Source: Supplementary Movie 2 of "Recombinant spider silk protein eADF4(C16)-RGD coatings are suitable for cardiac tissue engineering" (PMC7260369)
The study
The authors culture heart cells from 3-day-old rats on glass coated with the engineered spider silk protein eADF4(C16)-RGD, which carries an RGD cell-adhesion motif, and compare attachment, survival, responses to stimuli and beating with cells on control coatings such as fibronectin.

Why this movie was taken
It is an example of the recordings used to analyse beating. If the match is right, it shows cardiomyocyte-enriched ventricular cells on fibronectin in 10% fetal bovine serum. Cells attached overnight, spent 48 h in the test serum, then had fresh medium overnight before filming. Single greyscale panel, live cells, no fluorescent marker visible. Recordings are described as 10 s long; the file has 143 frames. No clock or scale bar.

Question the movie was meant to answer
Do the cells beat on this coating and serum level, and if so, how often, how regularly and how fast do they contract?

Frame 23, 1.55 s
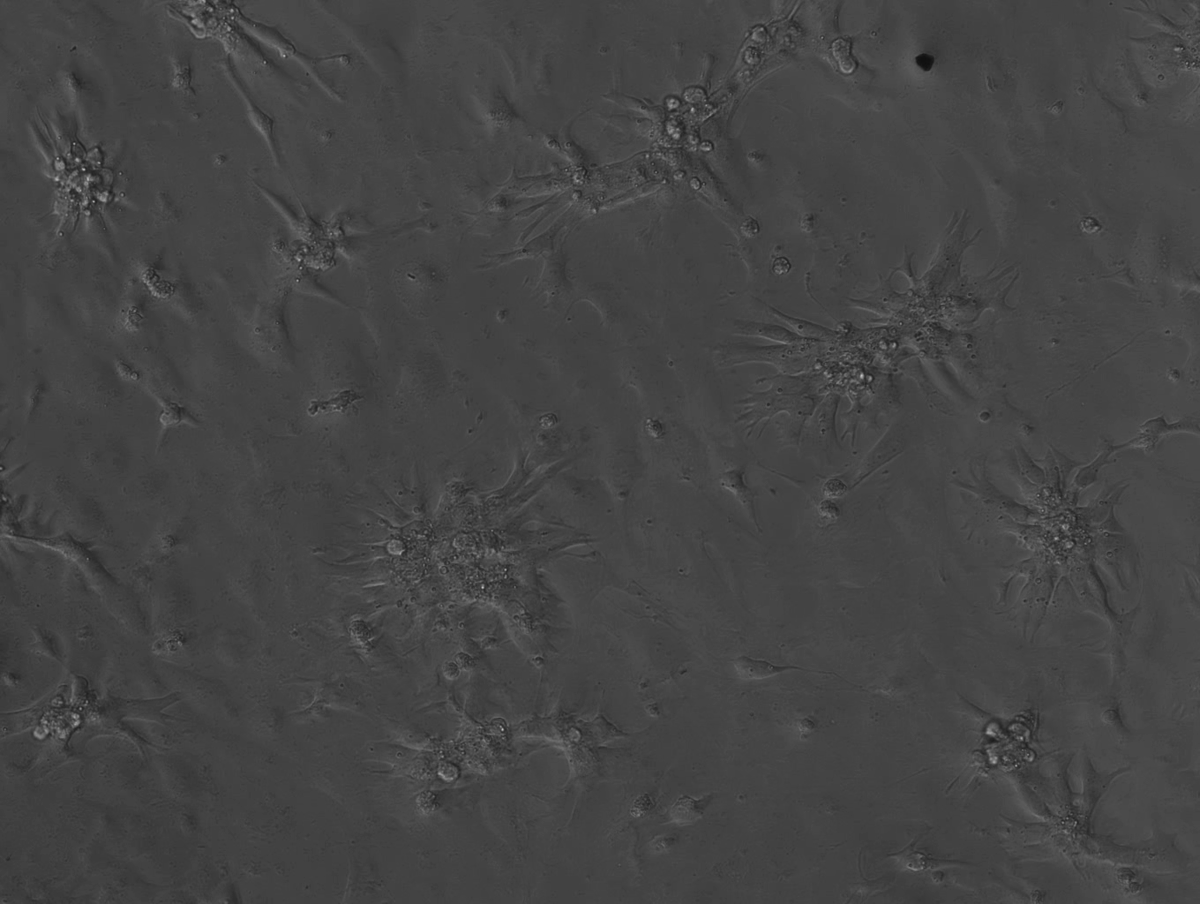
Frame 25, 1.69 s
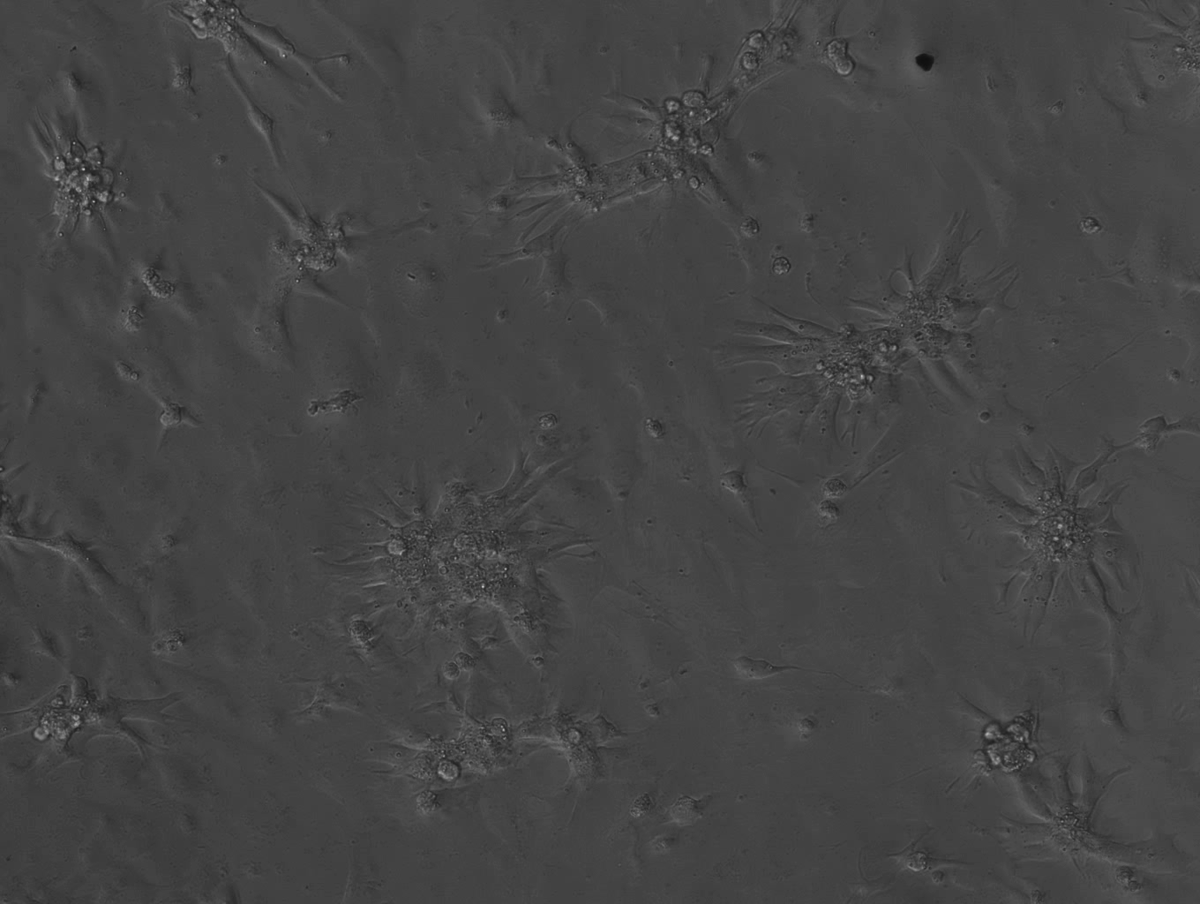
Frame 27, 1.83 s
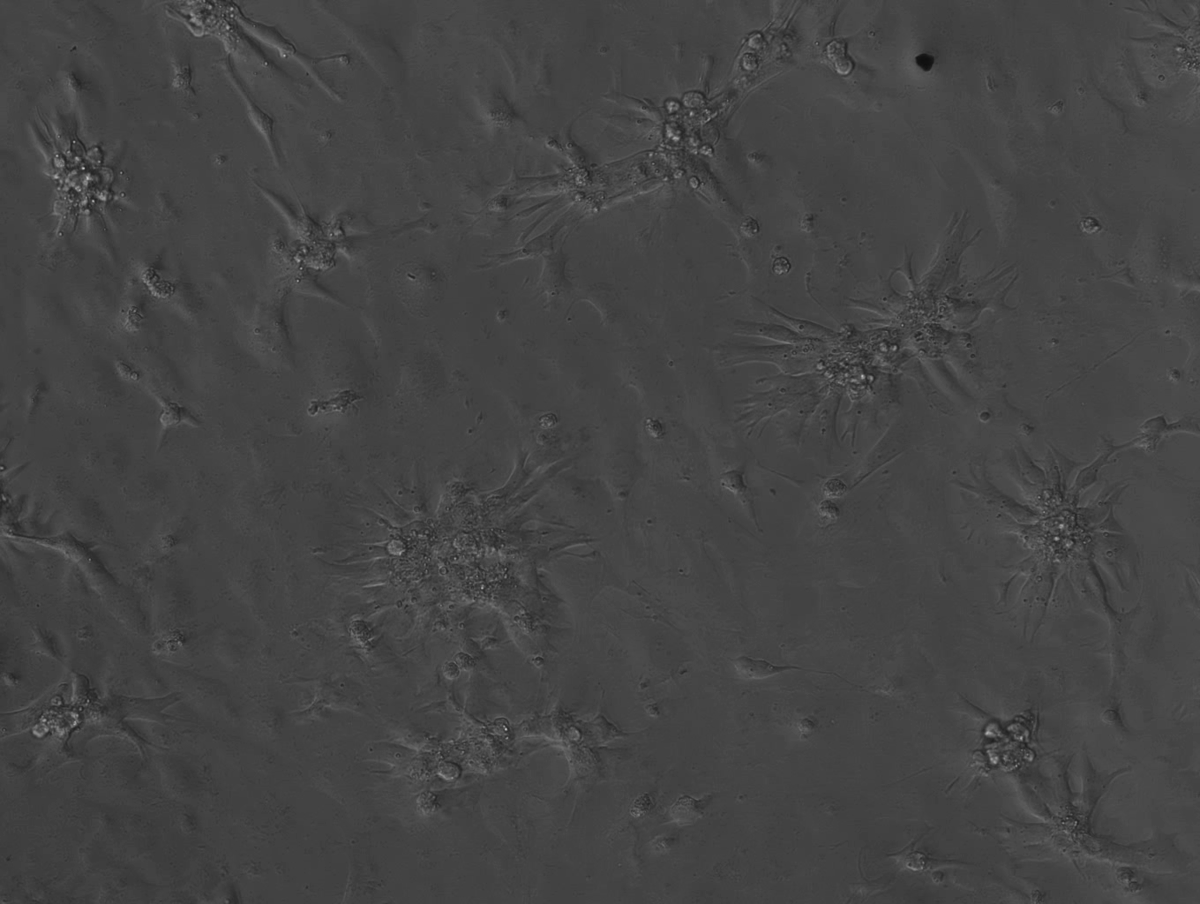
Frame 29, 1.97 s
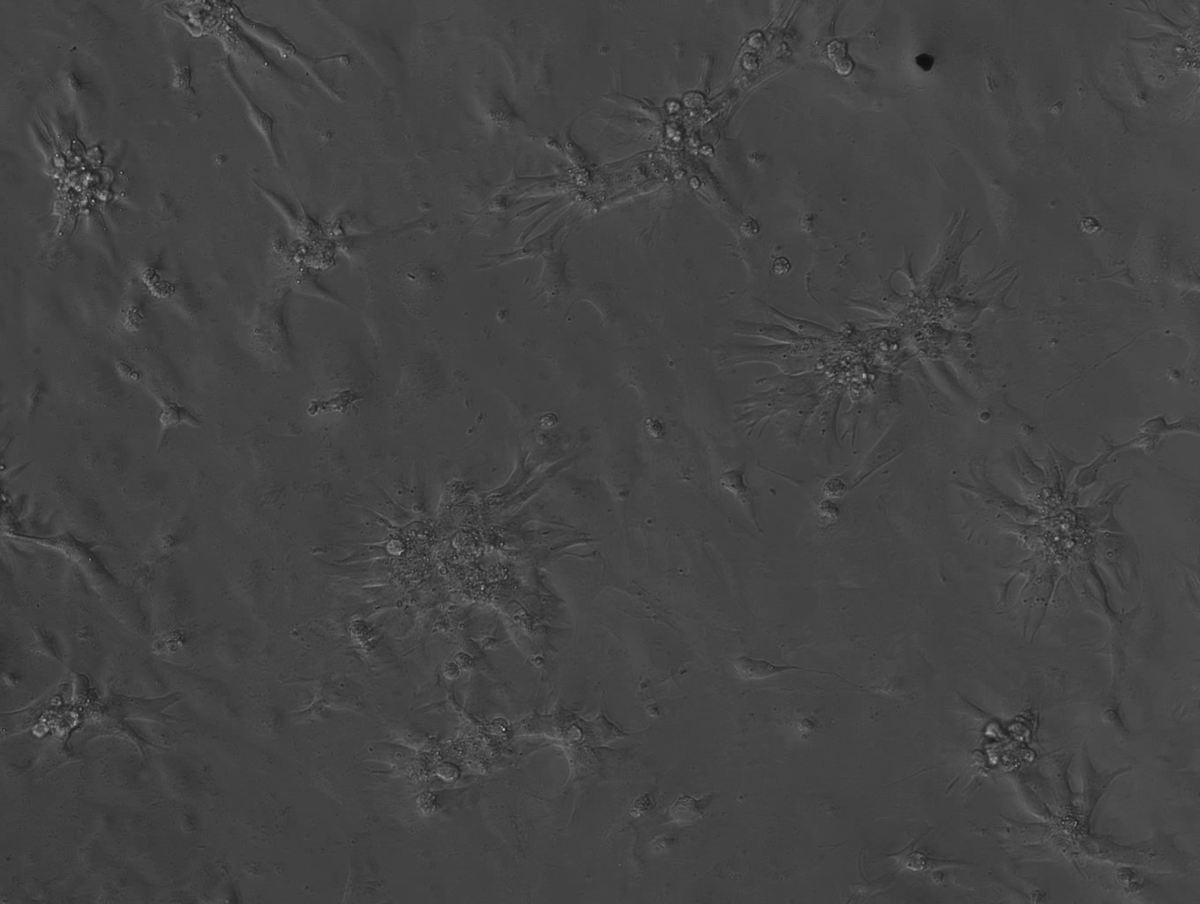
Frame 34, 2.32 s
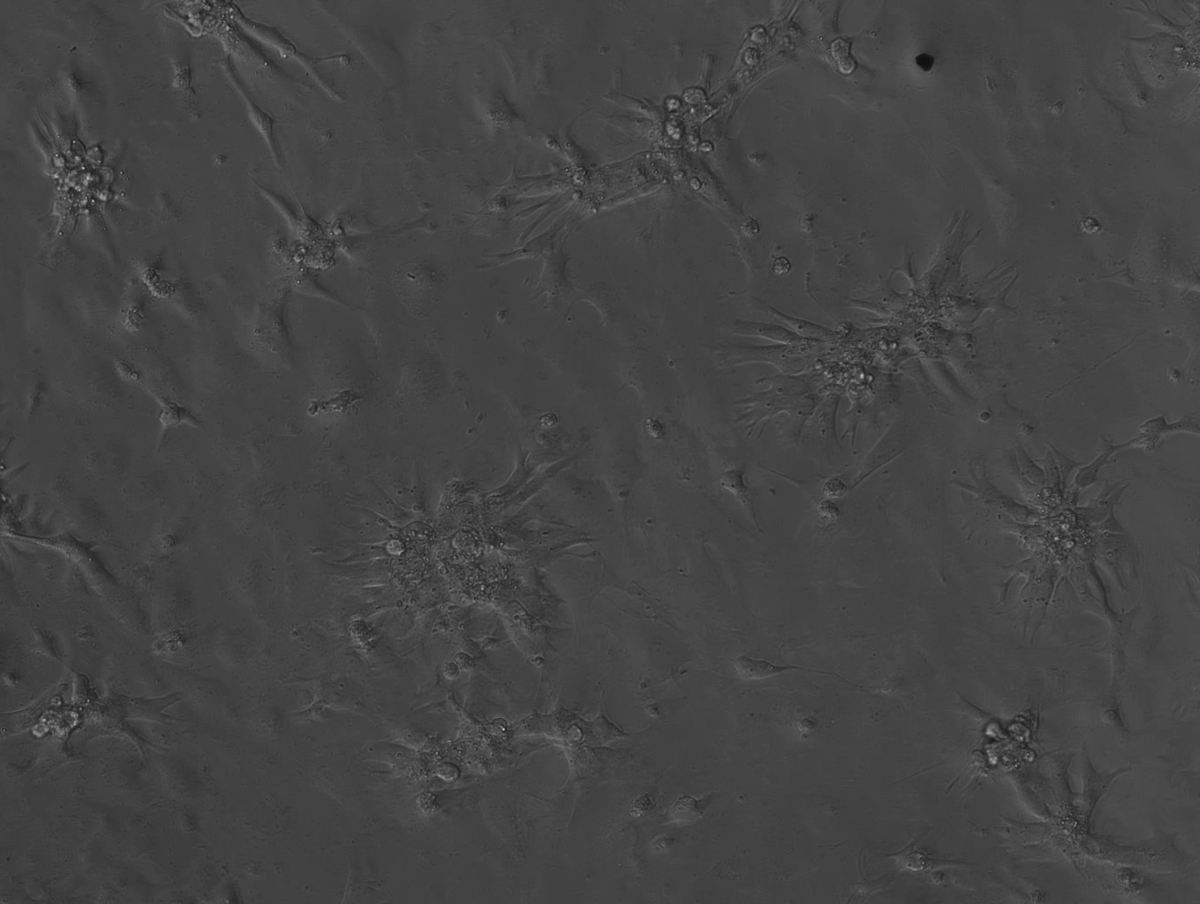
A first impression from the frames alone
Every beat crosses wide gaps at very low apparent speed without dropping an island. Seen: all tracked islands take part in all three beats, and crossing the field takes 0.15 to 0.18 s although few bridges are visible. If the rounded cells are about 10 micrometres wide, the speed is only several millimetres per second. Known: continuous heart-cell strands conduct far faster, and non-excitable myofibroblasts can relay activation with a delay over about 300 micrometres. Inference: a slow but reliable relay, with delay concentrated in the gaps, would be notable because slow conduction through weak coupling often fails intermittently. Stretch transmitted between islands is an alternative. The scale is assumed and contraction onset only approximates electrical activation.

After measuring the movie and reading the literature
Separated heart-cell clumps fire as one slow wave
In one movie, all of about 12 separated clumps of heart cells contract in each of three beats, in an order that takes about a fifth of a second to cross the field and reverses on the third beat; most of the delay lies between clumps, but what carries the signal across the gaps was not tested.

What carries the beat across the gaps was not tested. There is no voltage, no cell label, no cut gap and no scale, and none can be recovered from this file.

What is seen is clear. Heart cells here sit in about 12 compact islands on a floor of faint flat cells. All 17 measured regions contract once in each of three beats. From the left island to the top-right one takes 0.19, 0.19 and 0.22 s, a little longer than the reader claimed. Beats 1 and 2 start at the left; beat 3 starts at the upper right in mirrored order (correlation -0.8).

Comparing directions cancels each island's own lag before shortening, if path delay is equal both ways. The left islands then lie 13-32 ms after the first, a right-hand group at 86-100, the upper group at 142-158 and the corner at about 208 ms; rise and relaxation agree, and simulated sampling error is smaller than the steps. Within islands delay is small. So delay builds up between islands, but only in some gaps.

Several measurements do not fit neatly. Raw delays differ by direction for some pairs. Only 2 of 15 small gap regions have in-between delays, and both move with whichever neighbour fires first. The C strand shifted slightly before its own contraction in beat 3 and G's edge was marginal, although the facing edges of D1, E1 and F stayed still. Late onsets in beats 1 and 2 coincide with keyframes; beat 3 does not share this.

I infer electrical propagation through cells in the gaps. Sparse myocytes and passive myofibroblasts cannot be separated. About 3-5 mm/s rests on an assumed cell size.

Reliability is not established: three beats are too few. The other island movie repeats participation (10 of 10 islands, 9 of 9 beats), but neither the slow crossing nor the reversal. Confluent movies cannot test gaps.

The supplied label is wrong: Fig. 6c is this field, on silk, and its kymographs plot the lag and its change of sign for one pair. The authors call it clusters not all beating synchronously. The nearest opened paper already shows delayed relay across fibroblasts, with occasional loss of synchrony; delay across myofibroblast bridges and conduction through sparse myocyte paths are also known. What remains is a rereading of Fig. 6c as conduction delay, in one movie.

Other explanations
1) MECHANICAL PULL, about 6%. Against: with the neighbouring group already contracted, three facing edges stayed still: D1 and E1 (2 beats each) within about 0.03 px and F (3 beats) within about 0.04 px, against 0.5-0.95 px in their own beat. For: the C strand shifted 0.15 px early in beat 3 (control up to 0.10), and G's right fan 0.06-0.07 (control up to 0.056). So 3 of 5 facing regions are clean, 1 is above control, 1 marginal. Output of a check was cut off, so some listed cells were not read. Tug below codec sensitivity is not excluded. Rigid coated glass passes little strain (established knowledge).

2) INDEPENDENT OR WEAKLY COUPLED PACEMAKERS, about 6%. B-B intervals were 36.5 and 44.4 frames, M-M 36.5 and 38.5: unequal, yet each fires once per beat and the order reverses. Three beats cannot exclude phase-lagged oscillators.

3) CODEC OR FRAME TIMING, about 2% for the wave, more for the flatness of each group. The late groups' onsets in beats 1 and 2 finish at keyframes 25 and 61. Against: beat 3 gives the mirrored order with onsets away from keyframes. MOESM4 has another codec and is not a control for this.

4) ROUTE OUTSIDE THE FIELD: not testable; it would make speed per gap wrong.

5) DIFFERENT CONTRACTION LATENCIES alone: rejected as the whole cause by the reversal, but may explain unequal raw delays.

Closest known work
Nearest: PMC3123623, Kaneko 2011 (opened by passages). Cardiomyocytes joined by fibroblasts synchronise with delay: 0.7-6 ms with one fibroblast, 11 ms with two (0.016 m/s), and synchrony is sometimes lost. Same: relay with delay across non-myocytes. Differs: single cells of known type, and faster.

PMC5081362 (opened by passages): cites Gaudesius 2003 (not opened) for myofibroblast relay over about 300 µm with delay; simulates 71 ms at 1.2 mm. Same: delay in the gap, of similar size. Differs: engineered strands and a model.

PMC6438583 (opened by passages): neonatal rat cultures conduct with up to 75% non-conducting cells through branching myocyte paths; 10-14 cm/s, halved near the limit. Differs: far faster, no compact islands.

PMC7260369 (source, opened): plots the lag and its sign change for one cluster pair as asynchrony.

Left as new: only that about 12 islands in this one movie share every one of 3 beats with a reversible order, so Fig. 6c's lag looks like conduction delay. PMC10920281, PMC3564921 and PMC8178324 were seen as abstracts only.

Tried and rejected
Whole-frame difference as beat marker: dominated by keyframes. Plane wave: R2 only 0.66-0.72. Delay proportional to gap width: rejected. Four gap cells as graded relay: narrowed to 2 of 15, since two others simply match the F/J/K group. MOESM4 as codec control: dropped, different codec. Area moving with the beat (0.18 of field): not used as evidence for contracting flat cells. Fibronectin label: rejected. Scale from the paper: not found. Proven reliability: rejected; 0 failures in 3 beats allows a failure rate up to about 63%, and 0 in 9 for MOESM4 up to about 28% (95% limits, calculation).

